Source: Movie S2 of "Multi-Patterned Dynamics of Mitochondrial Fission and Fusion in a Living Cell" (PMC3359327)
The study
The authors follow individual mitochondria across whole living HeLa cells and mouse embryonic fibroblasts (MEFs), log each fusion (separate mitochondria becoming one) and fission (one becoming several), and test what membrane potential, microtubules and mitofusin proteins do in these dynamics.

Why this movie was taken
It is part of the basic description, showing an untreated wild-type MEF at the focal plane; wild-type MEFs are also the reference for the mitofusin knock-out cells. Mitochondria were stained with MitoTracker CMX-ROS and imaged at 37°C and 5% CO2 on a two-photon laser scanning microscope. The frames look thresholded to black and white: white is mitochondrial signal, black is everything else. Single panel. Red or green arrowheads mark an impending fusion or fission event (presumably red fusion, green fission). The paper's imaging interval is 15–20 s per cycle; the exact interval and length of this movie are not stated, there is no clock in the frames shown, and many file frames are repeats. Scale bar 5 µm.

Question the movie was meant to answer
How do individual mitochondria in a wild-type MEF change over time, and where and when do they join or divide?

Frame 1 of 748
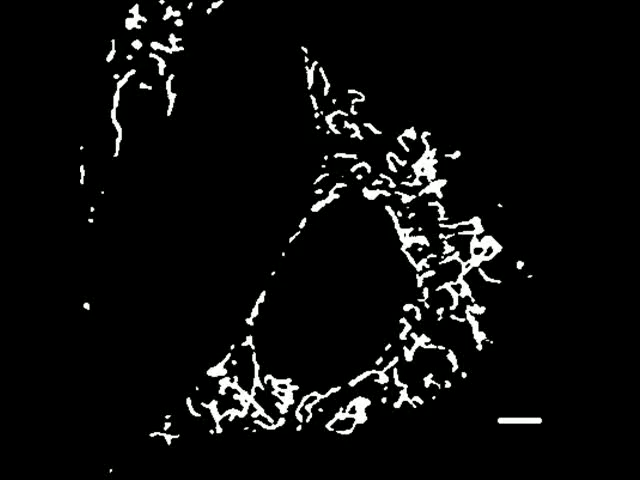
This fibroblast keeps its mitochondria as a population that continually joins and divides. From other work, mitofusins 1 and 2 tether and fuse outer membranes, OPA1 fuses inner membranes, and Drp1, recruited to the outer membrane, constricts and divides the tubules, often where ER wraps them. Motors on microtubules carry mitochondria into contact or pull them apart. Fusion lets them share matrix proteins, mtDNA and membrane potential; fission makes units that can be moved or removed. MitoTracker CMX-ROS enters polarised mitochondria, so the labelled organelles were energised when stained, but the binary signal no longer grades their potential.

At the start, the cell holds a mixed population, neither one continuous network nor uniformly fragmented. Short rods, curved tubules, branched clusters and small dots surround a large mitochondria-free area, almost certainly the nucleus. Most crowd one flank and the two ends of the nucleus, while a thin broken file lines the opposite side, where the cytoplasm in this plane is probably narrow. A neighbouring cell probably owns the separate group beyond, including a tubule about 10 µm long.

No event is marked yet. In a single thresholded plane, clustered mitochondria may merely overlap and gaps may be tubules leaving focus, so fusion and fission must be judged over time.

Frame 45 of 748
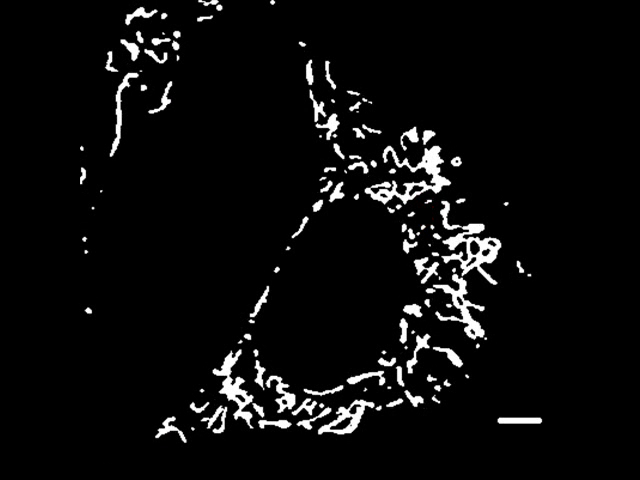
The fibroblast appears to make its first marked join here, at the end of the nucleus beside the crowded flank. A red arrowhead, presumably flagging fusion, points to a narrow gap between mitochondria next to the nucleus and the larger flank cluster. By the current frame they form one continuous looped band. Mitofusin tethering followed by OPA1-driven inner-membrane fusion would probably explain this, but the binary outline shows only that the signals connect, not that matrix contents mixed.

Nearby, the long tubule hugging the nuclear edge becomes a row of short pieces. With no fission mark, and several pieces appearing together, tilting out of the focal plane is as likely as Drp1 cutting.

Most other organelles bend and shift by a micrometre or so, probably through microtubule motors and cytoplasmic motion. The neighbouring cell's long tubule and the sparse perinuclear file persist, so remodelling is local rather than a cell-wide shift toward fragmentation or fusion.

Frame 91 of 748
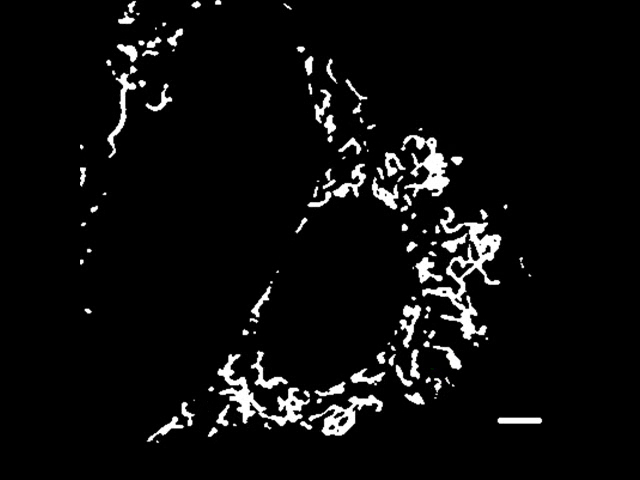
The fibroblast makes its first marked division here, in an arched tubule between the crowded flank and the far end of the nucleus. The tubule is continuous when the presumed fission arrowhead appears at its bend. By the current frame it is two mitochondria, roughly 3 and 4 µm long, with a gap where the bend was. Drp1 constricting the tubule, possibly at an ER contact, is the likely cause, though the frames show neither. Those two pieces were already separate at the start of the interval, so this looks like a brief join followed by a split near the same place. In other cells, such transient fusions can exchange soluble matrix contents, but a bend dipping out of focus could look similar.

The looped band I called joined earlier breaks into shorter pieces soon afterward, so that connection was short-lived or partly overlap. The flank's branched cluster and the neighbour's long tubule persist, so the cell shows turnover of connections without overall fragmentation.

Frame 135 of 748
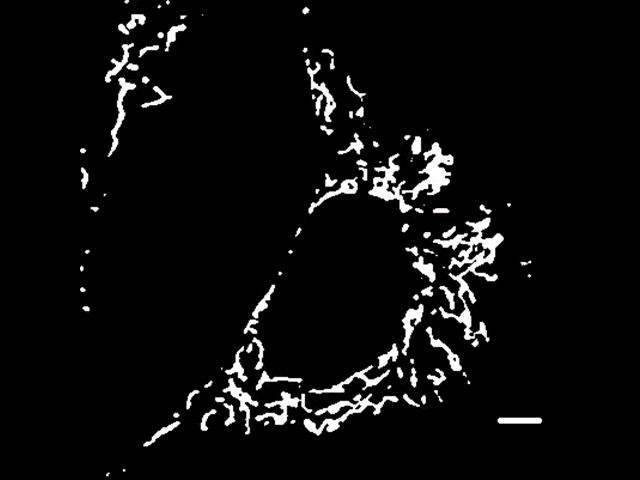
The fibroblast makes a second presumed fusion, at the end of the nucleus nearest the long, spindle-like mitochondrion. The arrowhead marks a narrow gap between a short, thick mitochondrion and a larger looped one. By the current frame they form a single V-shaped body continuing along the nuclear edge. Because the two lie nearly end to side before joining, mitofusins had a ready contact to tether, though the outline cannot show whether the inner membranes fused.

The partner also changes shape: its compact loop opens and stretches while adjacent mitochondria draw out into roughly parallel tubules, some near 10 µm long. Microtubule motors pulling along tracks that skirt the nucleus could produce this alignment, but tubules settling into the focal plane would also make them look longer and more continuous.

At the opposite end of the nucleus, short pieces now appear as a curved tubule ending in a ring, without a mark. The neighbour's long tubule persists, so this elongation is regional.

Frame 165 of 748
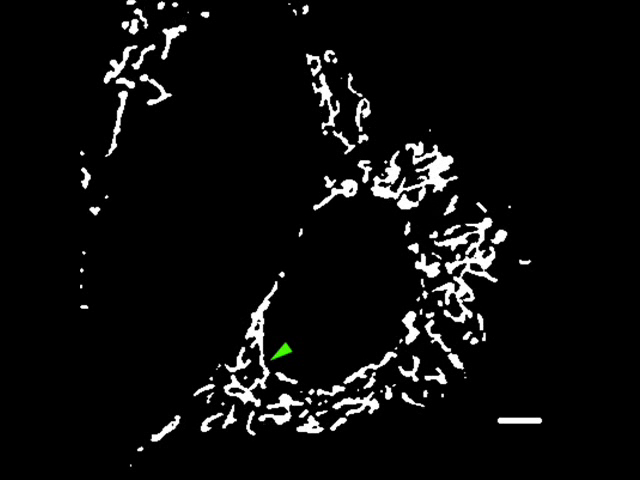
The fibroblast builds a long mitochondrion along the sparse side of the nucleus, and part of it is now marked for division. The spindle-shaped mitochondrion there first meets a straight tubule, replacing the small loops and fragments below it. That tubule then closes a narrow gap to a short piece at its lower end, giving a connected strand about 10 µm long. The presumed fission arrowhead points just above this newest junction, where the tubule is thin, but no break is visible yet. If it splits here, this would again be a brief join followed by separation. Tension from microtubule motors could straighten the tubule, with Drp1 perhaps acting at the thin site; neither is visible.

Around the adjacent nuclear end, the V-shaped product of the earlier marked fusion lengthens, then separates into a compact body and short rods as neighbouring parallel tubules also break up. Without marks, simultaneous fission and loss from the focal plane remain alternatives, so that elongation was not stable.

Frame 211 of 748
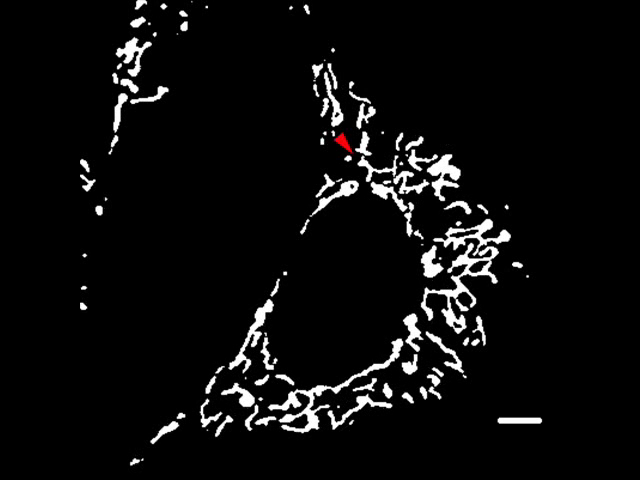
The fibroblast completes the division marked earlier: the straight tubule on the sparse side of the nucleus now ends short of the cluster below it. The join made just before has come apart near the same place, a second apparent brief join and split, although the gap alone cannot prove Drp1 cut it. The tubule's other end also separates from the spindle-shaped mitochondrion, meets it again, and is apart once more by the current frame, leaving a free piece about 3 µm long. The neighbouring branch of the spindle reaches down toward the cluster instead.

Elsewhere, the mitochondria look more connected. Pieces along the adjacent nuclear end become a tubule over 10 µm long that runs into a branched network, and flank mitochondria form open loops. The ringed mitochondrion at the opposite end extends a thin tail along a row of dots that has become a short rod, a small gap remaining. Unmarked fusion may contribute, but thin tubules entering focus would look alike.

Near that ring, a presumed fusion arrowhead marks a gap between a small dot and the foot of a short upright tubule in the outlying column. A branched perinuclear mitochondrion lies just beyond. The two are close enough for mitofusin tethering soon, but have not yet joined.

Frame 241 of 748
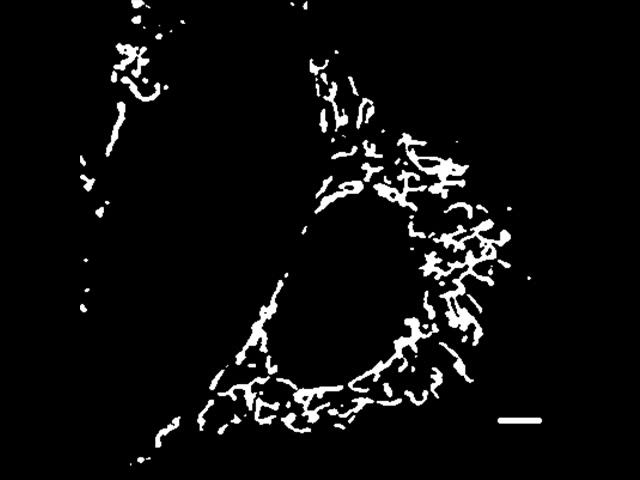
The marked fusion at the nuclear end beside the ringed mitochondrion appears to happen: the dot next to the arrowhead is replaced by a foot reaching sideways from the short upright tubule, while the branched perinuclear mitochondrion stays apart. By the current frame that foot is a separate, thin tubule, so this is probably another transient join, though the split is unmarked and may reflect a dip out of focus.

On the crowded flank, the open loops come undone: the bridge to a short perinuclear piece disappears, leaving a rod beside a forked cluster. The flank's larger clusters meanwhile meet one another and then a thick perinuclear body, so this region gains links as it loses others. Along the adjacent nuclear end, the long tubule gains a gap midway as its other half meets the compact body near the flank. Mitochondria thus exchange neighbours rather than simply grow or fragment.

In the probable neighbouring cell, a side tubule curls toward a cluster while the straight rod beside it persists, consistent with local pulling by motors or cytoplasmic flow.

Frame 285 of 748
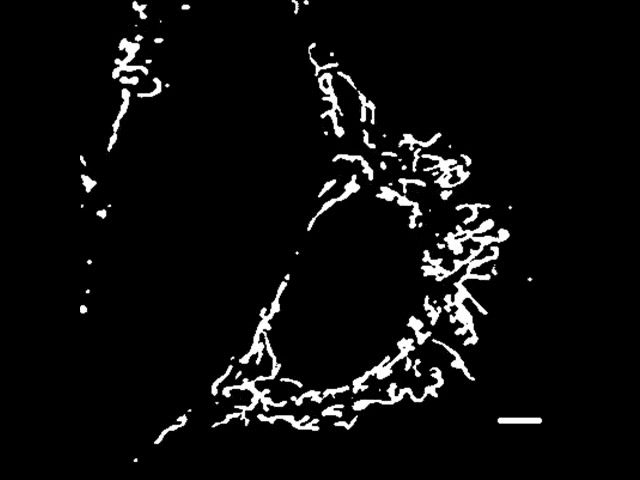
The fibroblast joins, splits and apparently rejoins mitochondria at one site on the sparse side of the nucleus. The spindle-shaped mitochondrion's inner branch first reaches a short piece at the nuclear corner. The presumed fission arrowhead marks the thin neck between them, above the piece's swollen end. The neck then opens into a clear gap, but by the current frame a slender tubule spans it again and runs into the network below. Drp1 constriction followed by mitofusin-mediated refusion could explain this, but so could a thin neck dipping out of focus or below threshold, since the return is quick and unmarked.

Along the adjacent nuclear end, the inner tubule becomes more broken while wavy pieces outside it link into a strand over 10 µm long. In the outlying column at the opposite end, separate rods form a branched, ladder-like mitochondrion. Connectivity thus shifts between neighbours, probably through motor-driven contact as well as fusion, without cell-wide fragmentation.

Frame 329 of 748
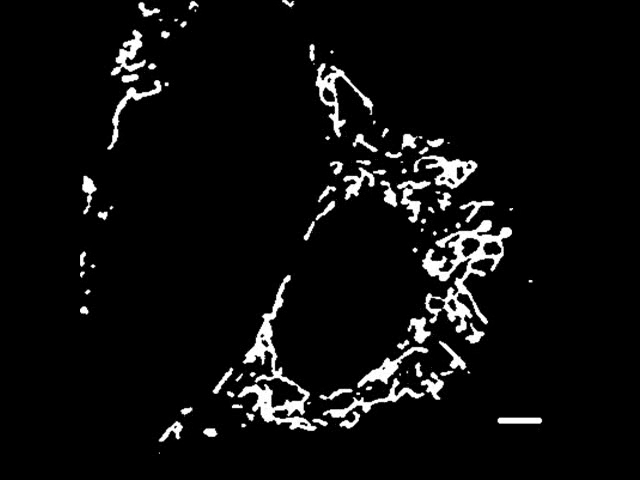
The fibroblast makes the flagged join in the outer strand along the nuclear end, then loses it. The wavy strand assembled earlier first separates from its hooked tip, and the presumed fusion arrowhead marks the gap. At the next visible change the two signals meet, but by the current frame a gap of about 0.3 µm has reopened between them. Because the ends stay close, mitofusins could readily tether them, and a fusion followed quickly by a split would fit. A bend dipping in and out of focus would look similar.

At the sparse-side corner, the tubule that re-spanned the marked neck persists, favouring a lasting reconnection over flicker. It now also meets a short curved piece, extending along the nucleus. In the probable neighbouring cell, the curled side tubule meets the long rod end to end, as if local movement brought them into contact before an unmarked fusion.

Flank tubules now enclose several loops, while the tubule at the opposite nuclear end separates into shorter pieces. Connectivity is again redistributed locally, without cell-wide fragmentation.

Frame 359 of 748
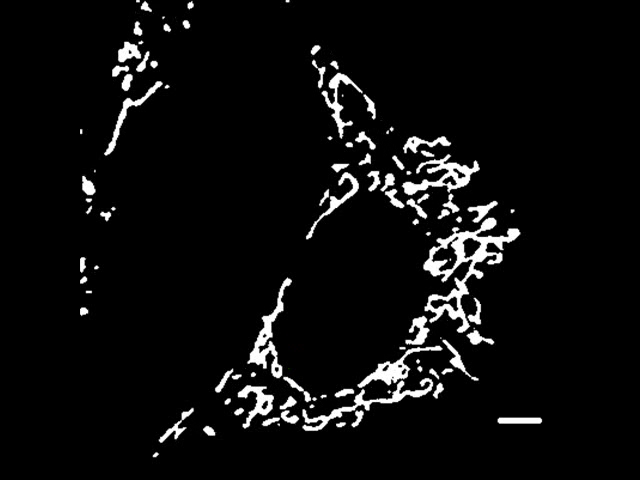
The fibroblast divides the long tubule at the sparse-side corner of the nucleus. The spindle-shaped mitochondrion's inner branch was continuous with the piece running along the nuclear edge when the presumed fission arrowhead appeared beside it. By the current frame the branch ends in a small ring, and the distal piece is a separate rod about 4 µm long. The break lies near the recent junction, so this is another apparent join followed by a split. Drp1 cutting is likely; curling of the new end into a ring could reflect released tension, but that is a guess.

At the opposite nuclear end, the reverse happens without marks: two rods meet end to end, then a hooked piece joins them, giving a mitochondrion roughly 12 µm long. Stepwise fusion fits, though tubules settling into focus could contribute. The probable neighbour's two tubules separate and meet again, so the contact I noted earlier was not stable. The outer strand meets its hooked tip again and keeps the hook by the current frame, while the rest of the tip separates.

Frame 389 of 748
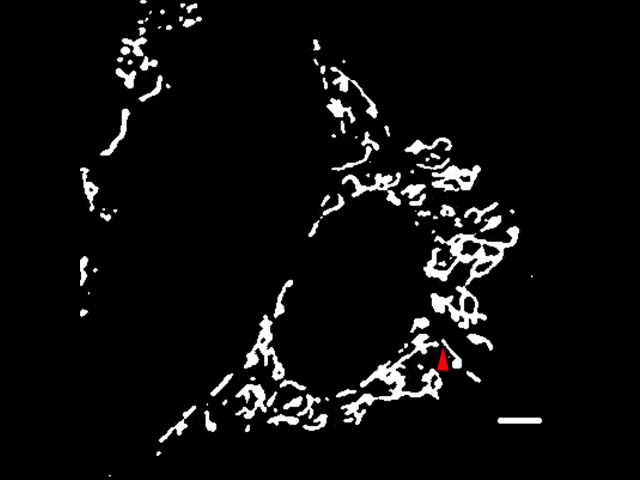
The fibroblast brings two mitochondria together, apart, and to the brink of joining again where the nuclear end meets the crowded flank. A slender tubule and a straight rod first lie tip to tip, then form one continuous arch. By the current frame the arch has opened at its apex, and the presumed fusion arrowhead marks this narrow gap, so the flagged join is still pending. Repeated contact gives mitofusins chances to tether, but the brief arch may have been overlap or an unmarked fusion and split.

At the opposite nuclear end, a hooked mitochondrion exchanges partners: it separates from its tail along the nuclear edge, then meets small neighbours on the flank side. The spindle-shaped mitochondrion and the outer strand each gain a gap, though the strand's hooked-tip connection survives. These changes are unmarked, so focus loss remains possible. The probable neighbour's tubules separate and stay apart, supporting loose contact rather than stable fusion.

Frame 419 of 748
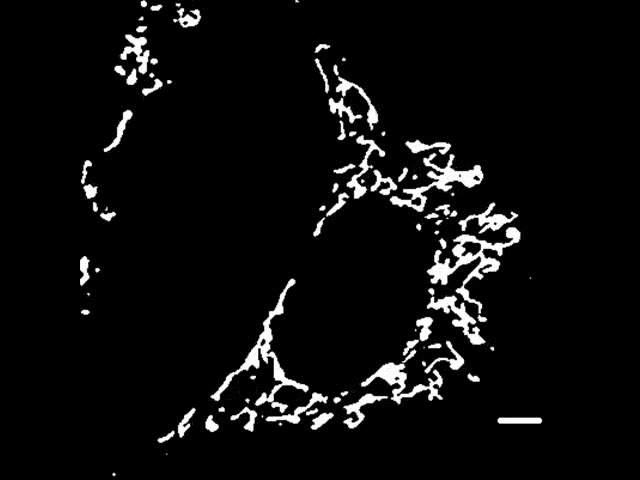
The fibroblast now assembles a long connected mitochondrion on the sparse side of the nucleus, while the flagged fusion near the flank does not produce a stable join. The spindle-shaped mitochondrion closes its recent gap and links at its outer end to a formerly separate rod, giving a strand about 15 µm long. Its inner branch also reconnects with the rod cut off at the earlier marked division, so that separation was reversible. These links persist into the current frame, which favours unmarked fusion over flicker, although settling into focus could contribute.

At the flagged site, the arch's tips draw almost together, with barely a gap, then the arch breaks up. Its outer rod meets a different short tubule, forming a hook. Tethering without stable fusion, or a quick fusion and split, would fit.

On the flank, a loose mitochondrion joins the forked cluster while that cluster's ring opens. The fibroblast thus extends one region as it rewires another.

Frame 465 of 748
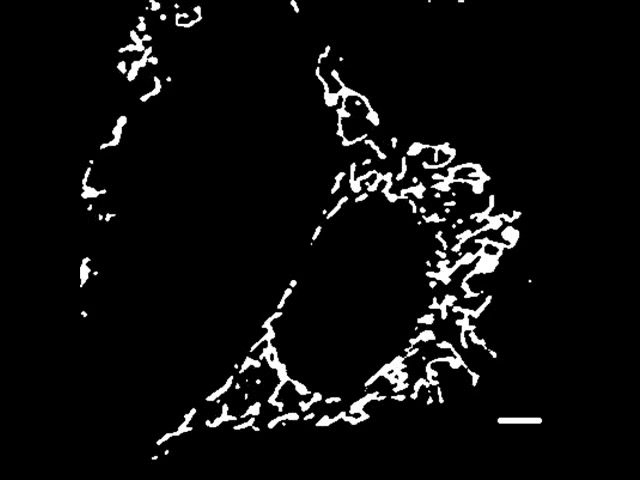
The fibroblast joins and then divides two mitochondria between the crowded flank and the nuclear end nearest the outlying column. A wavy, hooked mitochondrion bends down until it touches the branched cluster below it, and the presumed fission arrowhead marks that bridge. At the next change a clear gap replaces the bridge, and it persists. The outer partner is left as a nearly closed loop that seems to include a curved arm previously attached to the cluster. Drp1 cutting beside the new junction could hand membrane and contents from one mitochondrion to the other, although overlap cannot be excluded.

On the sparse side, the roughly 15 µm strand now breaks at several places, so it was less stable than I suggested, while its reconnected inner branch persists. Near-simultaneous thinning and gaps make partial loss of focus as plausible as repeated fission. Meanwhile the outlying column loses its link to the perinuclear mitochondria, but its own rods meet in a continuous branched loop, probably by contact and unmarked fusion.

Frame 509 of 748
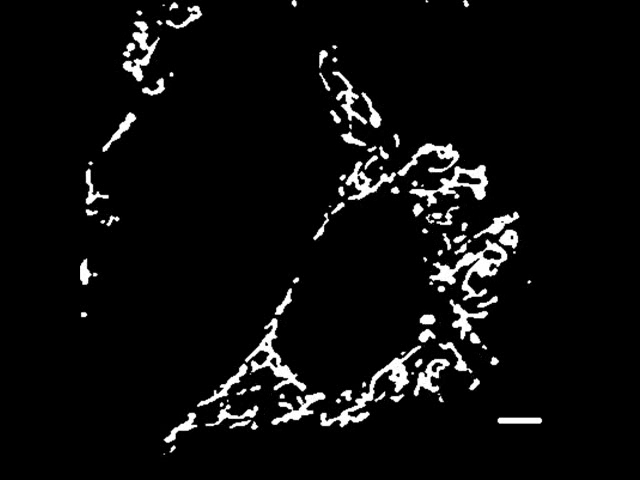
The fibroblast carries out the flagged fusion at the nuclear end nearest the outlying column, then seems to pass one partner on. The presumed fusion arrowhead marks a narrow gap between a rod in the perinuclear file and a short piece just ahead of it. The two next form one strand along the nuclear edge. By the current frame a gap has reopened, and the short piece appears to belong instead to a tubule about 6 µm long that runs from the perinuclear tangle. That tubule's tip stops a hairline short of the arched flank mitochondrion, close enough to tether but not visibly joined. Successive mitofusin-mediated fusions with a split between them would let a small mitochondrion link two larger ones in turn, although overlap or focus could contribute.

On the sparse side, pieces of the broken strand realign and reconnect beside the persisting inner branch, so those breaks were reversible or partly focus loss. The outlying column's branched loop breaks into short pieces. Its breakup and the regained strand again show opposite local changes in one cell.

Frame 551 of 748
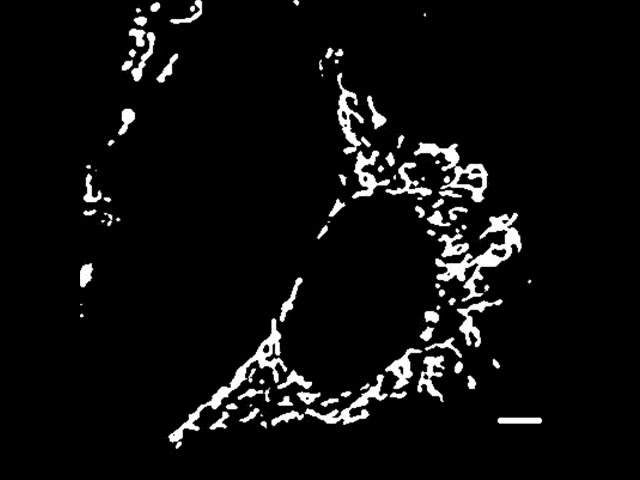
The fibroblast divides a mitochondrion where the nuclear end meets the crowded flank, then reuses one product. A bar along the nuclear edge was continuous with the frame-shaped flank mitochondrion when the presumed fission arrowhead marked their junction. A gap then opens there, and the stub below the bar also comes away. The freed bar briefly meets the perinuclear file through a thin bridge, then joins an S-shaped piece instead. Drp1 cutting followed by mitofusin-mediated fusion would hand it to new partners, though only the division is marked. The perinuclear tubule that had drawn close to the arched mitochondrion no longer reaches toward it, so that approach did not become a lasting join.

On the sparse side, the strand closes its gaps and now spans about 18 µm, its longest yet, and the outlying column regains a branched tubule. In the probable neighbour, the straight rod rounds at one end as its tail breaks up, perhaps through retraction, local swelling or loss of focus.

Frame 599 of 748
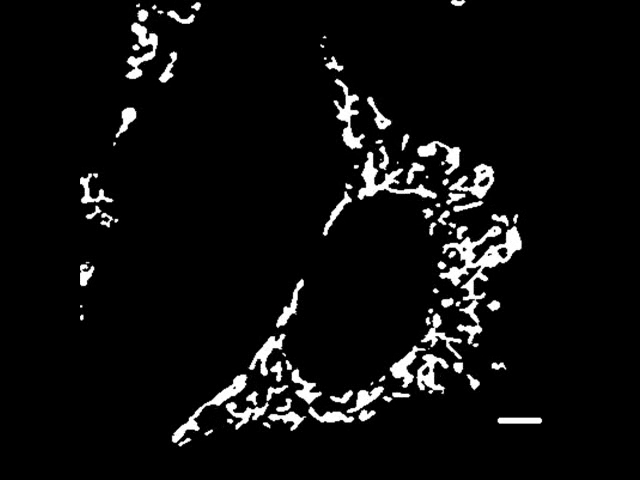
The fibroblast makes the flagged join on the sparse side of the nucleus, then loses it. The presumed fusion arrowhead marks a narrow gap between the upper perinuclear rod and the tip of the long strand. Next they appear as one mitochondrion, but by the current frame the gap has reopened near the same place, and the strand I measured at about 18 µm has parted lower down too. Fusion followed by Drp1 cutting would fit, though these breaks are unmarked and thin necks could have left focus.

Further along the same side, two short pieces meet as a rod about 5 µm long and stay joined, so unmarked fusion is more plausible there. The freed bar at the flank end changes partners again, leaving the S-shaped piece and connecting to the nuclear-end cluster over roughly 9 µm. On the flank, a side tubule breaks into short pieces, one now a round body. The probable neighbour's rounded mitochondrion persists, favouring a real shape change over flicker.

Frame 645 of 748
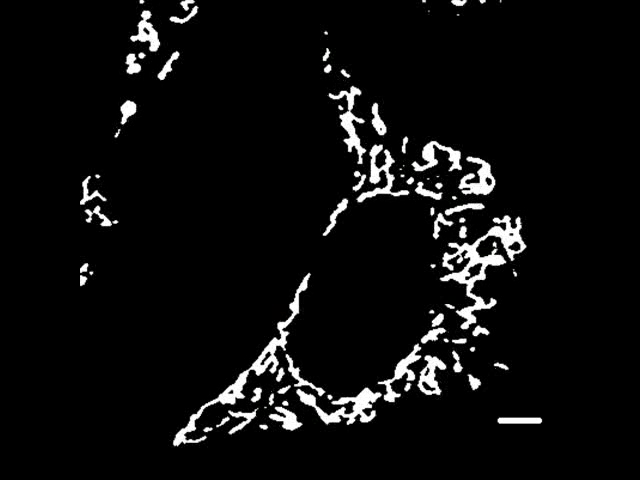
The fibroblast restores the long strand on the sparse side of the nucleus, where its inner branch is also marked for division. The upper perinuclear rod meets the strand again, and by the current frame the lower breaks have closed too, giving a connected path of about 25 µm, its longest yet. The join I called lost was therefore reversible, through refusion or a thin neck returning to focus.

The presumed fission arrowhead marks the thin inner branch just after it links the strand to the nuclear-edge mitochondrion. A gap then opens at the nuclear-edge end. By the current frame the branch spans that gap again, but its other end has parted from the strand, so it has changed owners. Drp1 cutting at one end, mitofusin-mediated refusion there and a second cut at the other end would fit, as would thin necks falling below threshold.

On the flank, fragments of the side tubule form a zigzag mitochondrion continuous with the branched cluster, its side arm reaching where the round body lay; unmarked fusion is plausible. The bar along the nuclear edge instead parts from its flank-side tip, so connections are still exchanged locally.

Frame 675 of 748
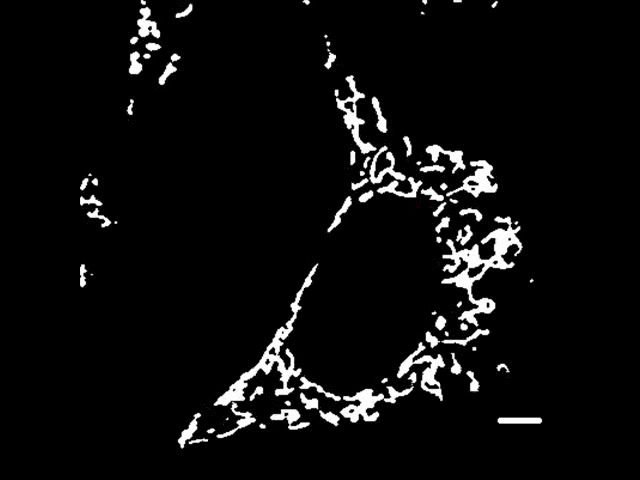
The fibroblast makes the flagged fusion at the nuclear end nearest the outlying column, while the same mitochondrion loses its other end. The presumed fusion arrowhead marks a narrow gap between the bar along the nuclear edge and a small forked piece, not the flank-side tip it had parted from. By the current frame the bar ends in that fork, and a short piece at its opposite end is separate. Mitofusin-mediated fusion and Drp1 cutting would let one mitochondrion gain and lose material at once, though the loss is unmarked.

On the sparse side, the roughly 25 µm strand parts near its outer tip. It also parts from the upper perinuclear rod by a hairline gap and is joined to it again by the current frame, so that link is repeatedly broken and remade or hovers near the limit of detection. On the flank, the zigzag mitochondrion curls into a small ring, and pieces below it form a tubule about 6 µm long.

The probable neighbour's rounded mitochondrion abruptly gives way to a thin fragment, so focus may explain its apparent swelling better than I suggested.

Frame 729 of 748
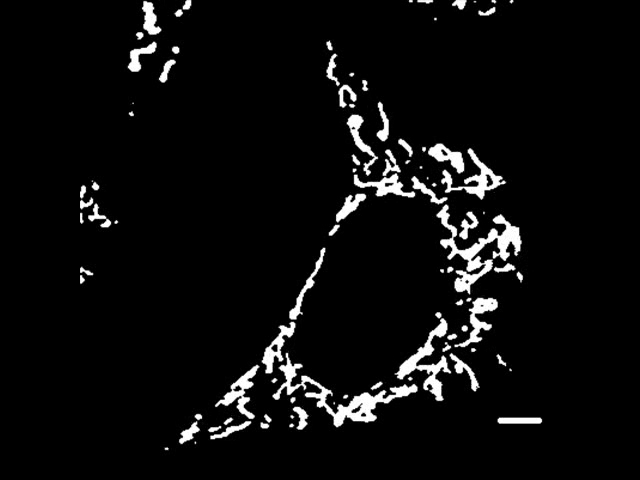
The fibroblast cuts a flank mitochondrion at a marked neck and then bridges the cut again. The roughly 6 µm tubule below the small ring first curves up and meets the short body under that ring, briefly linking the nuclear-edge mitochondria to the flank cluster. It soon parts from the nuclear-edge side, and the presumed fission arrowhead marks the neck between ring and body. A clear gap opens there, leaving the body with the lower tubule. By the current frame a short neck joins ring and body again, slightly to one side of the old one. The ring has also lost its tail to the cluster, so ring, body and tubule end as one mitochondrion apart from it. Drp1 cutting followed by quick mitofusin-mediated refusion would explain this, though overlap could mimic either join.

Nearby, a round body merges with the rod along the nuclear edge into a mitochondrion about 8 µm long. On the sparse side, the long strand parts again, including from its upper rod. The outlying column resolves into a loop and a round-headed tubule, through unmarked fission or focus. The cell still remodels locally without overall fragmentation.

